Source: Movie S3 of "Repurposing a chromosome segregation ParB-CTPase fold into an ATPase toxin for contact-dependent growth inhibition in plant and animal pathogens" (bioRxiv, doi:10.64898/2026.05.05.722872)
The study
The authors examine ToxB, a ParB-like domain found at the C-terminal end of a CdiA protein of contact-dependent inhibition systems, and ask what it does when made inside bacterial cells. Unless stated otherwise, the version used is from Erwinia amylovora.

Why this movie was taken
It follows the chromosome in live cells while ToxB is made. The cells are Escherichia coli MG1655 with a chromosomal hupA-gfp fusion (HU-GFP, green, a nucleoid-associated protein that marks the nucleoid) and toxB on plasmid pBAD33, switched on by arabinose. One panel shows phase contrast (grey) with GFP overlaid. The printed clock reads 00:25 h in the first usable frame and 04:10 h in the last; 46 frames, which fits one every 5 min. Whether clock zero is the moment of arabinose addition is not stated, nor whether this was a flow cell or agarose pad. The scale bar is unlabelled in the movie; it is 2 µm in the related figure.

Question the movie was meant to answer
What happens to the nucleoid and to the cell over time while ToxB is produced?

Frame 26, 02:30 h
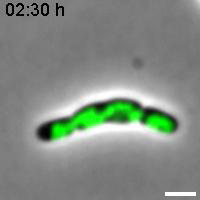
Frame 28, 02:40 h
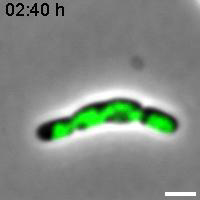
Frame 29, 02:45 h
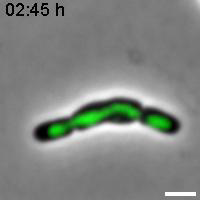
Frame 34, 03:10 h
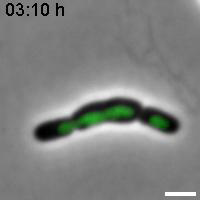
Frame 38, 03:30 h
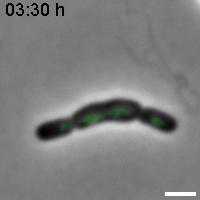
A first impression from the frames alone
DNA joined across one waist retreats as a single unit, while the unjoined nucleoid condenses in place. Frames: at 02:45-02:50 the bridged end nucleoid slides toward its waist. In the same step the far end of the inner strand withdraws from the opposite waist, so both ends of the connected DNA move toward a shared middle. The end nucleoid beyond the DNA-free waist becomes a compact oval roughly central in its compartment and does not move toward its waist. Inference: the one-sided polar clearing may be mechanical. Contracting DNA would pull in whatever is still tethered through an open waist, with no need for a pole-specific or repair-directed process. This accounts for the asymmetry that the notes leave between transcription/translation arrest and RecN-type gathering. A display or focus change at 02:45 makes absolute widths unreliable, but the opposite directions of the two moves are hard to get from a simple image shift.

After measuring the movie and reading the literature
Joined DNA in one dying chain shrinks together
In one poisoned E. coli chain, the DNA linked through one constriction drew in from both ends as the chain seemed to leak, while one separate DNA mass shrank in place; but the DNA had begun leaving the left pole about 45 minutes earlier, before a link through that constriction was visible.

Said first: this is one chain, and the tests of cause (cutting the bridge, scoring many chains, a permeability dye, unsaturated HU-GFP) cannot be run on these files. The one causal check available, order of events, went against the reader's wider claim.

The chain has a left end, a long middle and a right end compartment. The reader saw left and middle DNA, joined through the left waist, draw together while right DNA condensed in place. I straightened the chain and measured each edge. Between 02:45 and 02:50, at equal peak brightness and outline, the left DNA's outer edge moves 8.1 px toward its waist and the middle strand's far end moves 4.6 px the other way, while the right mass stays near its compartment centre. So 1 of 1 bridged end mass retreated and 0 of 1 unbridged did. Image drift and thresholding do not reproduce this, and the printed panels in Figure S4D show the same net change.

Several measurements limit it. At 02:40-02:45, when clipping ends and focus may shift, the left edge first moves outward, so its net move is 6.2 px; a compression block edge lies there. The middle strand withdraws a frame earlier than the left. The middle centroid barely moves, left and middle DNA separate at half maximum, and the right mass shrinks at least as much with no tether.

The step coincides with phase brightening of all compartments and debris that the authors mark as released content. I infer late contraction of compact DNA as the chain leaks, with left and middle acting as one object (0.5). Trigger and coupling are untested.

The claim that this accounts for one-sided polar clearing is weak. The left pole clears at 02:00 when left waist signal is 0.11 of peak, below the right waist at 0.22; the visible bridge follows over 5-15 min. A thin unseen tether is possible. A phase-dark mass stays at that pole, so displacement by polar material is a serious rival; polar glycogen does this in other E. coli.

Figure S4D plots the cell, and its kymograph has steps that fit both events, but the text calls the condensed state stable and does not discuss the asymmetry. Fast contraction and DNA movement through a septum are known. New is only the paired comparison in one failing chain; Movie S4 cannot test it.

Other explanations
Likelihoods for the late step, summing to 1 with the 0.5 above.
(1) Independent local contraction of L, C and R. For: R shrinks with no tether; C's centroid hardly moves; L and C separate at half maximum. Against: L's centroid moves several px toward the waist, R's does not, though L's centroid is cut at the waist. 0.25. No simulation was run.
(2) Push: a DNA-excluding polar mass (aggregate, glycogen or dense cytoplasm) displaces L toward the waist. For: clearing precedes the bridge; phase-dark left pole persists; polar glycogen offsets nucleoids in E. coli. Against: material unidentified, dark phase may simply be DNA-poor cytoplasm, and it does not explain C's opposite move. 0.1 for the late step, about 0.5 for the early clearing.
(3) FtsK pumping L's DNA into C. For: L's share falls from 0.21 (frame 20) to 0.13 (frame 33), C's rises from 0.55 to 0.68. Against: shares are clipped early and offset-biased late; FtsK moves DNA mostly when the septum is a narrow channel, while this waist is 12-13 px in phase. 0.05.
(4) Display, focus or compression artefact. Raising the threshold on frame 28 to 215 moves L's edge only to 23.5 and leaves C ending at 110.5, against 26.5 and 104.5 at frame 30 half maximum; S4D shows the same net change. But focus and block effects are real at 28-29. 0.07 as full account.
(5) RecN-type gathering. The paper sees no SOS induction or DNA cleavage. 0.03.

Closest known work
Nearest opened: PMC5345879 (passages). Same: HU-marked DNA moves directionally through a constriction in E. coli. Differs: FtsK pump, narrow septum, no toxin or leakage. What is left as new is only the single-cell comparison of a bridged and an unbridged end mass in a chain that is failing.
PMC4488752 (opened, passages): rifampicin or chloramphenicol contract nucleoids in length and width within 0-5 min; no chain or bridge comparison.
PMC12009437 (opened, passages): nucleoid collapse within 10 min of halting transcription or translation; same difference.
PMC12706056 (opened, passages): polar glycogen excludes and offsets the nucleoid; supports the push rival; nutrient transition, no toxin.
PMC12462666 (opened, passages): RecN- and RecA-dependent compaction at midcell after ciprofloxacin; needs a damage response not seen here.
PMC11205073, PMC3636022, PMC6338858 (abstracts only): DNA-cytoplasm phase separation, nucleoid exclusion of polar aggregates, DNA rigidified after LL-37 entry.
In 10 searches of open papers I found none scoring retreat by bridged versus clear waist.

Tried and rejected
Whole-image drift: registration gave 0 px at every step from frame 20 to 40 except one of 0.05 px. Threshold-only explanation: tested on frame 28, does not reproduce frame 30. Automatic waist finding failed at frames 8-11, so those ratios are not used. R's inner half-maximum edge failed at frames 19-24 where signal filled the waist; not used. Signal share as proof of DNA transfer: rejected for clipping and offset. Movie S4 as a replicate: rejected for resolution and chroma blocks.

